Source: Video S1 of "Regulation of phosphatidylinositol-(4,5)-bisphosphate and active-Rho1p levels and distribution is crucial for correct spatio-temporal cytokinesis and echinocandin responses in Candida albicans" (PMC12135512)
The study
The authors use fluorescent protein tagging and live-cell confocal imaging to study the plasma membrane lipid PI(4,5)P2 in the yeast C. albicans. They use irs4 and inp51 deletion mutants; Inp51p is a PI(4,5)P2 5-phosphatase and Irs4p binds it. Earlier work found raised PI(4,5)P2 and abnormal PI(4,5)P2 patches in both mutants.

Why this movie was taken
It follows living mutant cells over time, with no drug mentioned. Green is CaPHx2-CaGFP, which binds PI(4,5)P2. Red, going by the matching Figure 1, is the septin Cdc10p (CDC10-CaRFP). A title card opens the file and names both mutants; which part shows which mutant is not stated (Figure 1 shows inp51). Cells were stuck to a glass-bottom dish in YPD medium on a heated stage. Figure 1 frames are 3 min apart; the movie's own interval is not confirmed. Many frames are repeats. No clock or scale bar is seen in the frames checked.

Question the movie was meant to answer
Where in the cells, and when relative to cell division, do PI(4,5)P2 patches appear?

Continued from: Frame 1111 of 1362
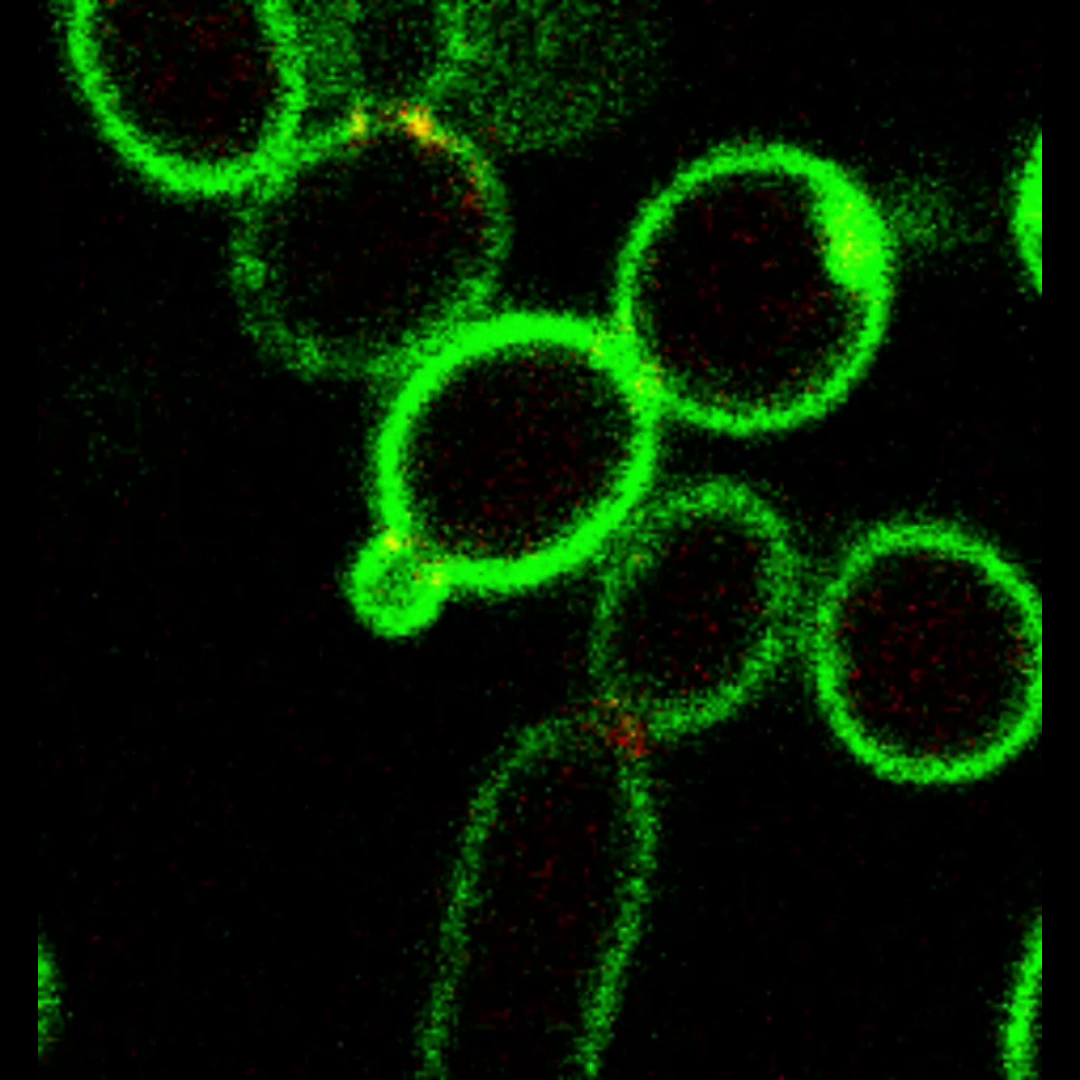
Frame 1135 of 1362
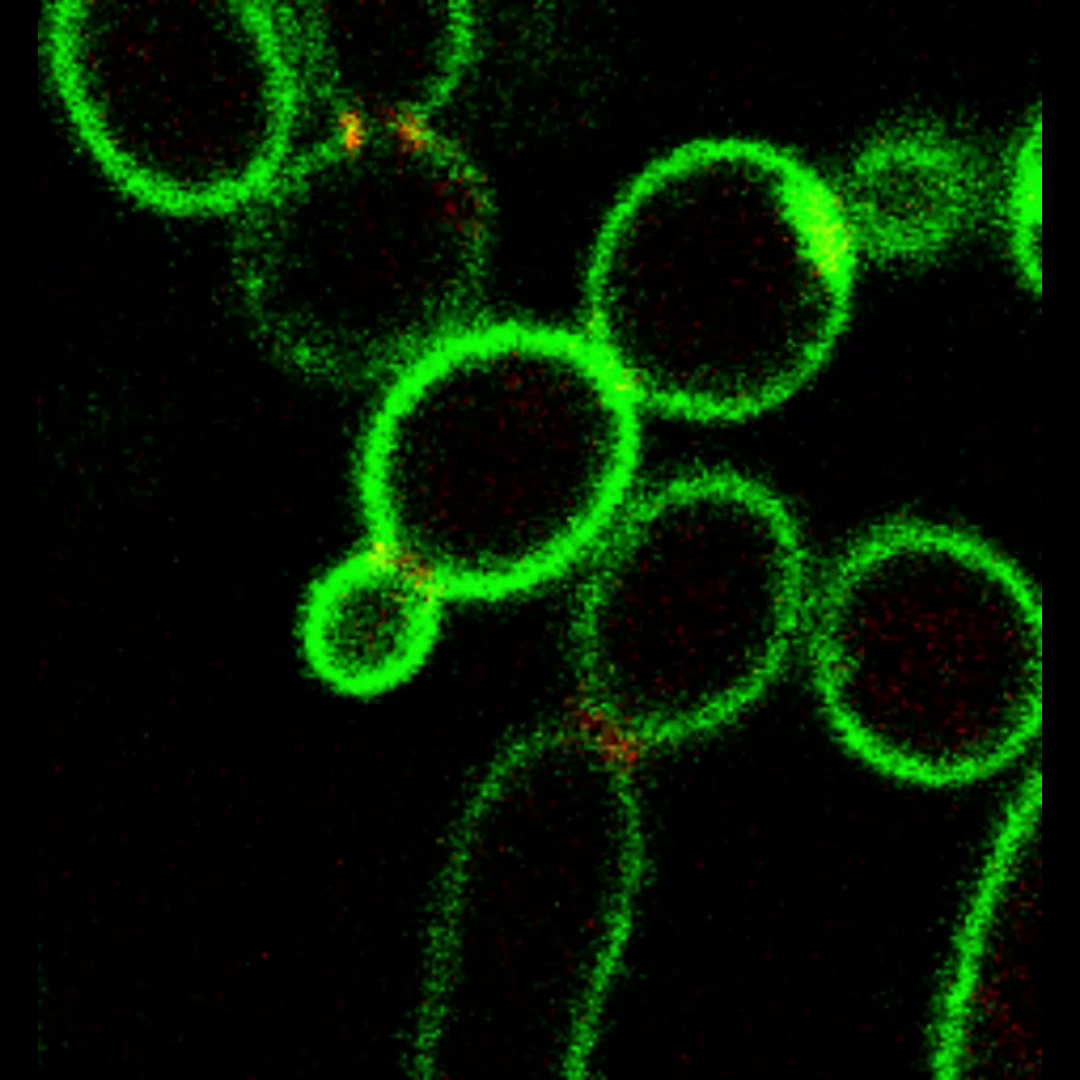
The round cell is building a bud at its PI(4,5)P2 patch. The faint haze has enlarged and resolved into a dim rim around a darker interior, while Cdc10p at the patch climbs to more than twice the signal along other bright membrane. That excess is too large for bleed-through, so it is real septin, most likely a new collar, although its shape at the neck is not yet resolved. An existing patch therefore does not prevent septin assembly or polarised growth there, and may mark the site where the cell budded or divided before.

The patch itself flattens against the membrane and bulges inward less. That could reflect remodelling or partial clearance, but the cell's rim also thins, so a shifted section may explain it.

The bright-rimmed cell's bud grows steadily, with Cdc10p flanking its neck and no inward patch. In the upper pair, Cdc10p marks both sides of a neck as the neighbour's rim sharpens, probably one collar cut across. The elongated cell's Cdc10p now spans its neck more fully, without resolved split rings, so no cytokinesis is established.

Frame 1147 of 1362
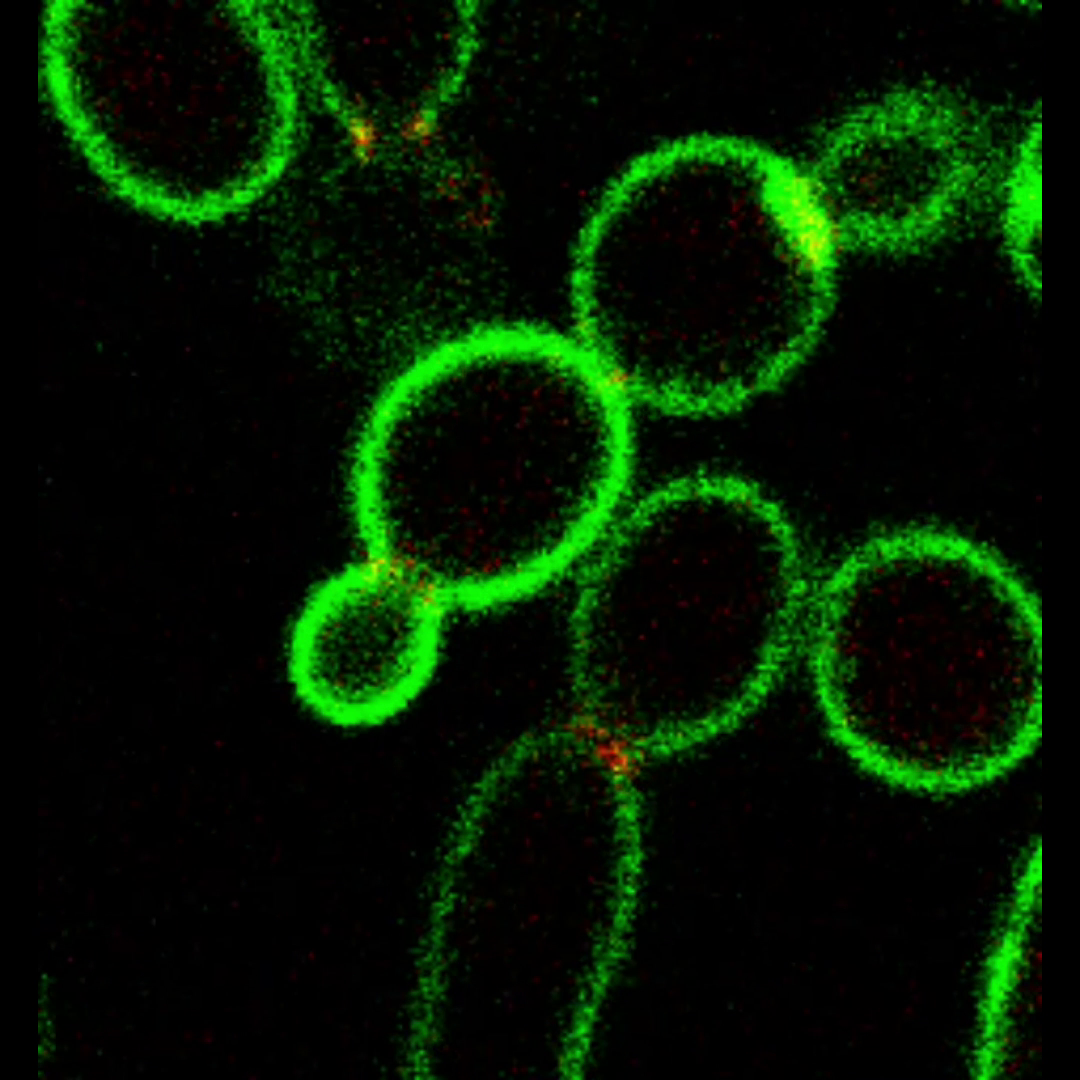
The new buds keep expanding over a single recorded time step, and none of them forms a PI(4,5)P2 patch. The bright-rimmed cell's bud enlarges away from its neck, where Cdc10p stays faint on both sides, and CaPHx2-CaGFP remains an even rim.

Beside the round cell's patch, the dim companion also grows and now seems to meet the patch-bearing membrane. Cdc10p along the patch's outer face strengthens again, to about three times the signal on other bright membrane, which fits a septin collar maturing at this bud's neck. The patch stays thick rather than flattening further, which weakens the idea of clearance and fits slow turnover.

The elongated cell's neck Cdc10p is again stronger on one side, without resolved rings, so it gives no sign of cytokinesis. In the upper pair, the lower cell fades from the plane while Cdc10p still marks both sides of the neck, so this is lost focus, not lost lipid.

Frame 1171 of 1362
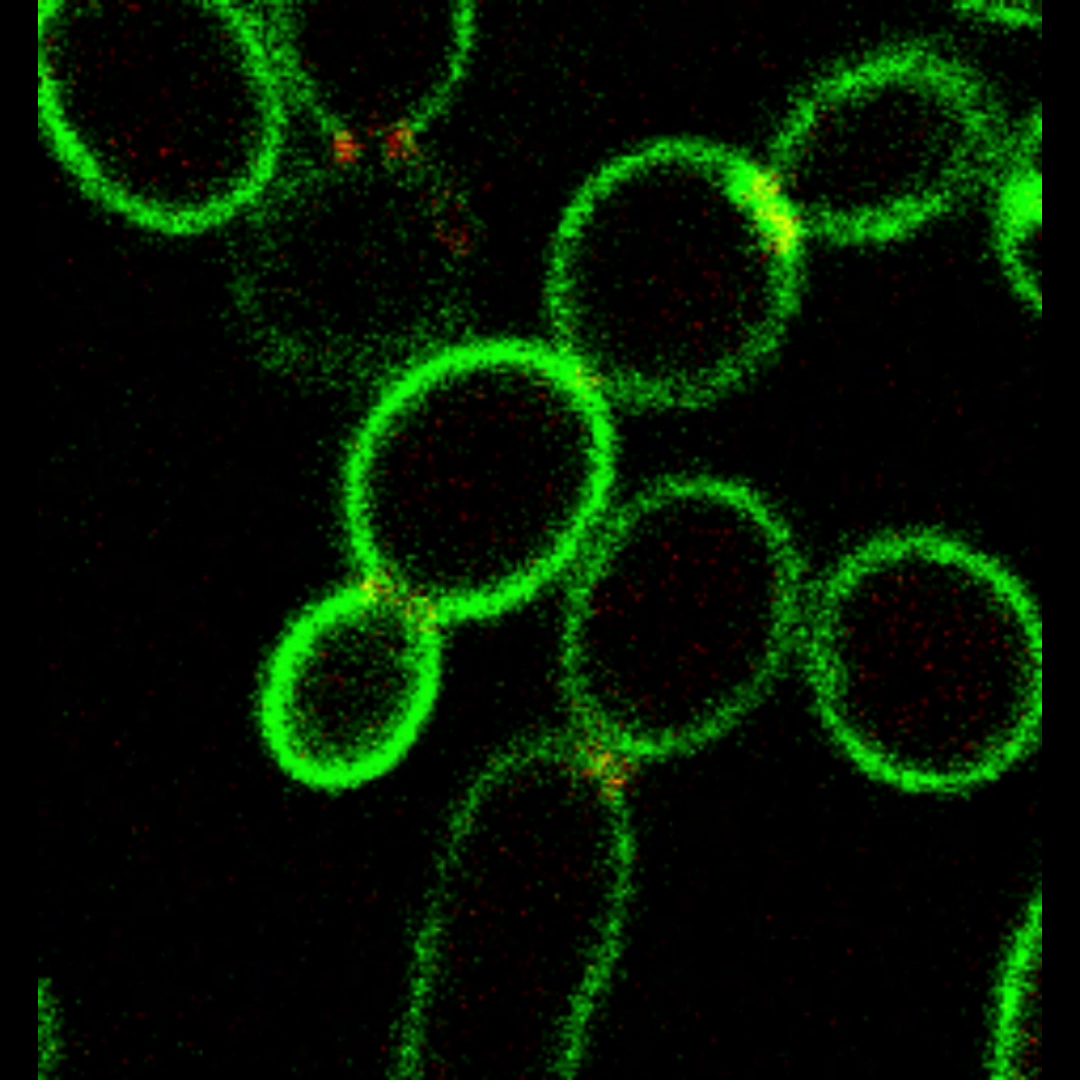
The bright-rimmed cell's bud is in active polarised growth, turning from a sphere into an ovoid over two recorded steps. Its length increases away from the neck, where weak Cdc10p still flanks an opening of similar width, as expected if secretion is directed mostly toward the tip. CaPHx2-CaGFP forms no inward patch, but the bud's rim stays strong while its mother's thins. PI(4,5)P2 may be enriched in the bud, though a small focus shift could look the same.

The companion beside the round cell's patch also enlarges and its rim sharpens. Cdc10p along the patch's outer face rises further, to about four times the signal on other bright membrane, and forms a band where mother and companion meet. This is a septin collar, so the companion is almost certainly the round cell's bud, although a cell at the field's edge has its own CaPHx2-CaGFP mass facing it. The patch becomes slimmer; modest remodelling is possible, but part of that cell's rim dims too.

The elongated cell's neck Cdc10p spreads, then weakens into a small spot. In part 1a, ring splitting or collar weakening came before patches, but here no split rings or new patch are visible yet.

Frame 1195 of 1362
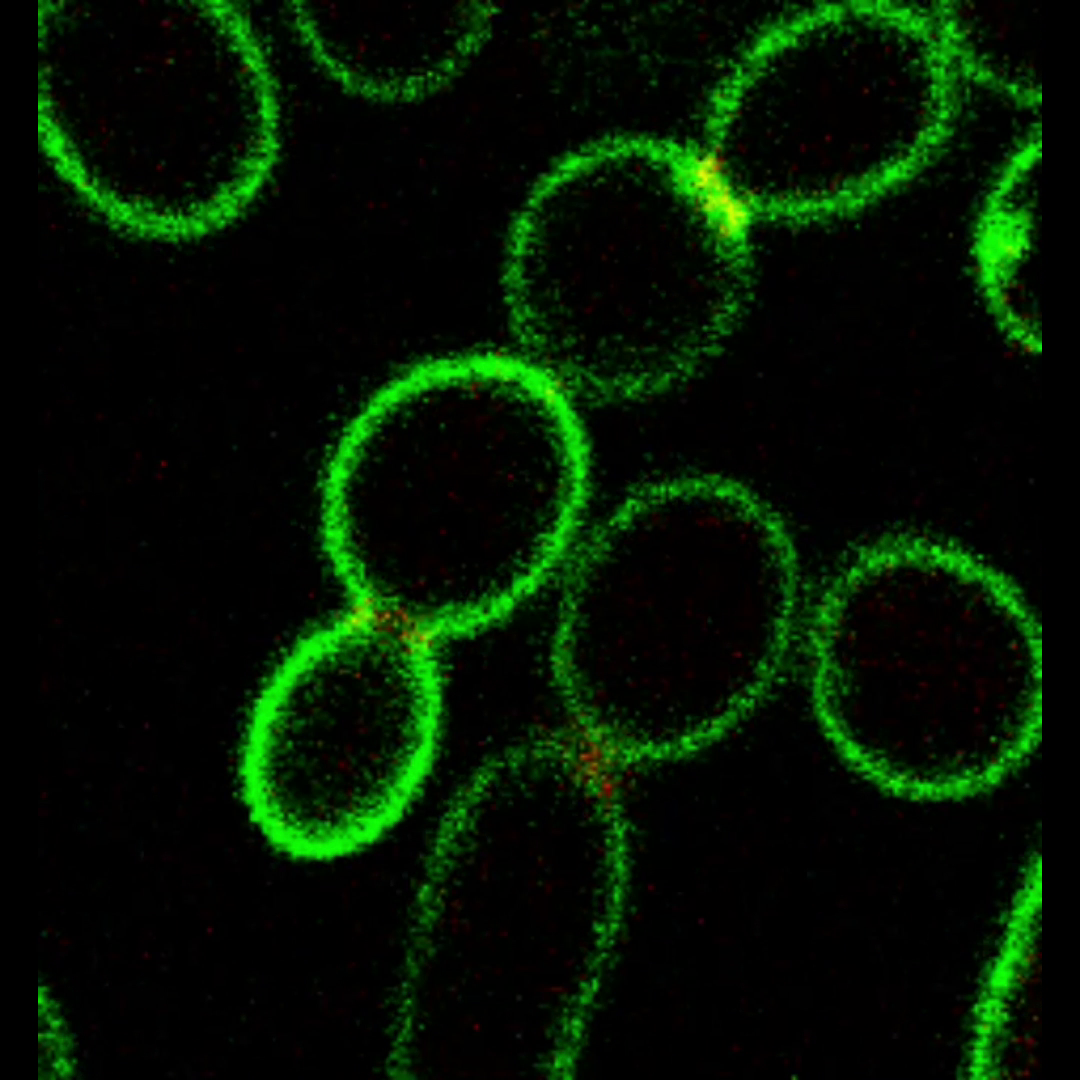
The companion beside the round cell's patch now reads firmly as that cell's bud. It enlarges over two recorded steps and keeps contact at the patch while moving clear of the edge cell, whose own CaPHx2-CaGFP mass no longer faces it closely. Cdc10p stays at its plateau in one band across the neck, well above the signal on other bright membrane, as expected for an unsplit collar. The mother therefore builds a large bud directly at persistent PI(4,5)P2. The patch's birth was unseen, so it still cannot be timed against division.

The bright-rimmed cell's bud keeps lengthening away from its neck. Cdc10p there now spans the neck as a faint band, probably the same collar cut at another depth, and no patch forms.

At the elongated cell's neck, Cdc10p again forms a diffuse band, so its earlier shrinkage to a spot was probably a focus effect rather than collar disassembly. In the upper pair, the lower cell and neck vanish abruptly, leaving the upper rim closed; a shifted section explains this better than cytokinesis.

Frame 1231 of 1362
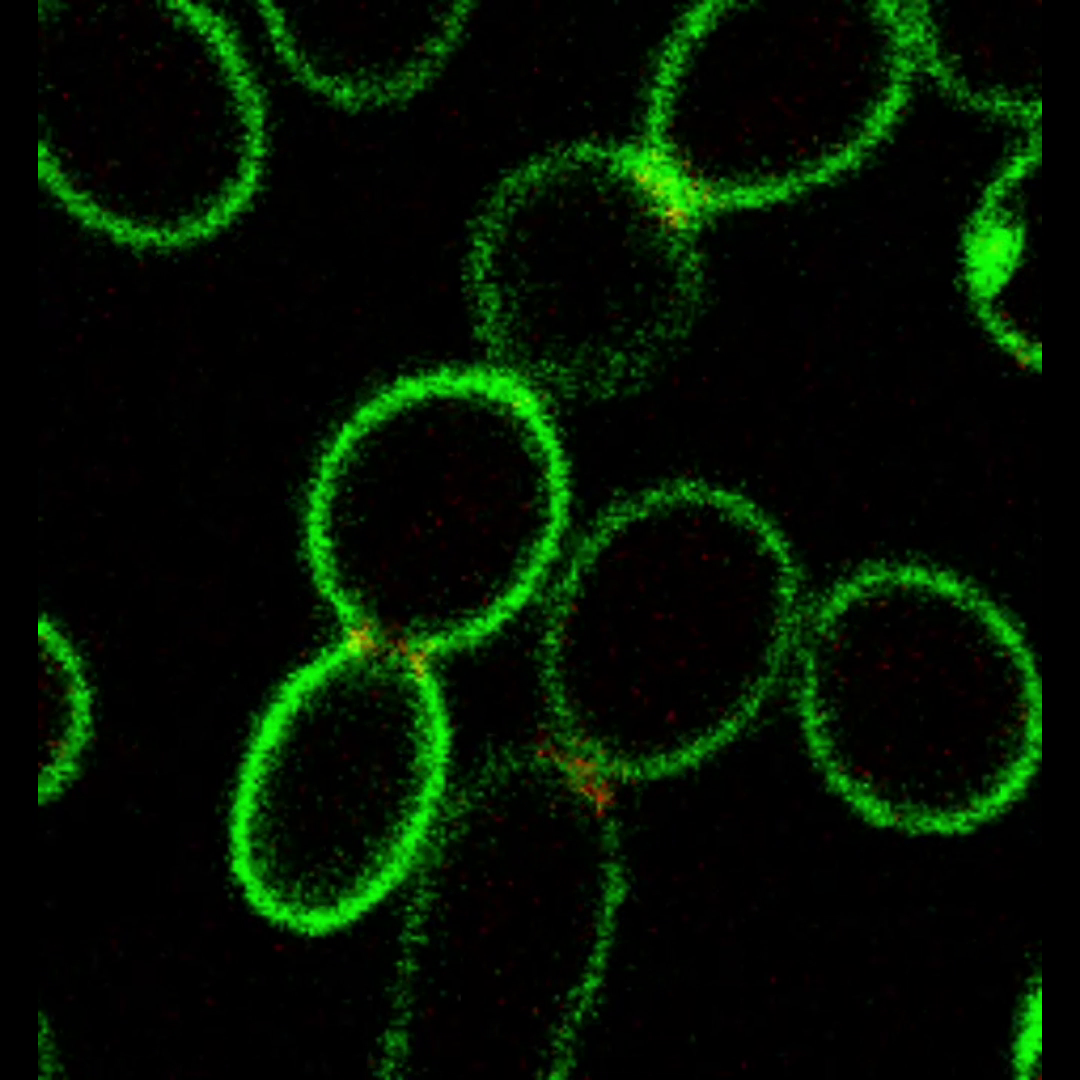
The bright-rimmed cell's bud is reaching full size. It lengthens over the first two recorded steps but hardly at all in the third, so tip-directed growth is stopping. Cdc10p returns from a faint band to a spot on each side of a neck of similar width, as expected for one collar cut at a different depth. The neck is still open and CaPHx2-CaGFP forms no patch. A halt in growth came just before septin splitting in the oval mother of part 1a, so division may be close, but it is not visible yet.

At the round cell's neck, the patch persists while that cell's rim fades from focus. Cdc10p lies partly offset toward the bud and drops by about a third in the last step. This could be early collar disassembly, though the fading rim makes a focus change possible. The edge cell's PI(4,5)P2 mass becomes a compact inward bulge, though drift and focus may contribute.

The elongated cell's Cdc10p still crosses its neck without resolved rings. A cell entering from the side briefly shows diffuse Cdc10p-channel signal throughout its interior, possibly autofluorescence in a damaged cell or vacuolar protein, not septin assembly.

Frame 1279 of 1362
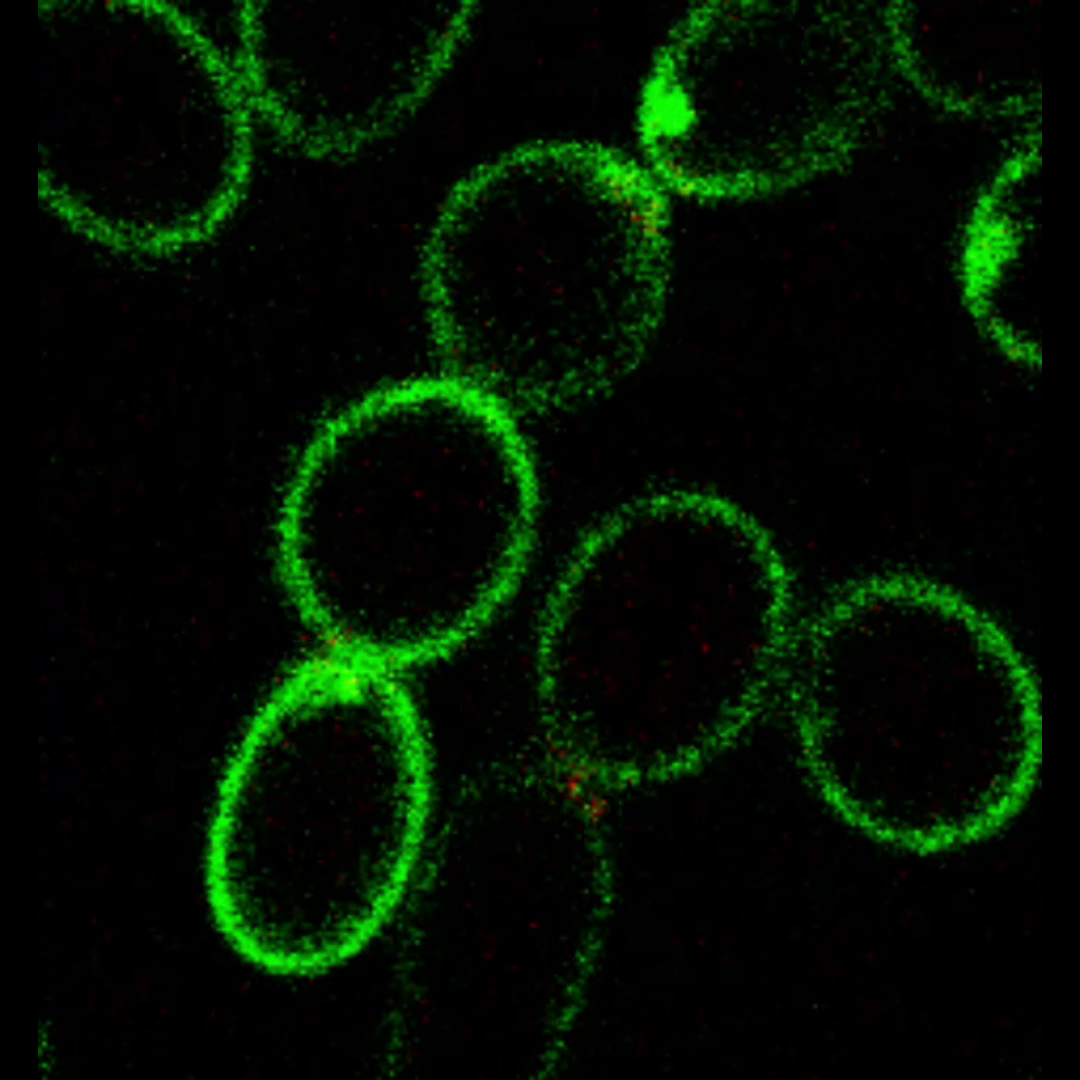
The bright-rimmed cell is undergoing cytokinesis, and its daughter gains a PI(4,5)P2 patch at the neck. Its bud has almost stopped lengthening. Cdc10p first flanks an open neck as two spots, then shrinks to one weak spot while CaPHx2-CaGFP crosses the gap and stays across it. Only in the last recorded step does the crossing membrane thicken into a patch on the daughter side. Faint Cdc10p then lies on both the mother's and the daughter's side of the junction, as split rings would, but the signal is too weak to be sure. The order fits closure first and lipid accumulation during or just after it, although new septum membrane could add to the signal.

The round cell's patch bulges inward again as its rim sharpens, so its earlier slimming was probably a shifted section. Its neck Cdc10p falls to background and then returns faintly, mainly on the mother's side with a little toward the bud, while a compact patch appears in the bud beside the neck. This may be a second late division with a daughter-side patch. The mother's patch nearly disappears in the same step as its rim dims, however, so focus changed and the bud patch's birth is uncertain.

The elongated cell's neck Cdc10p fades without a patch.

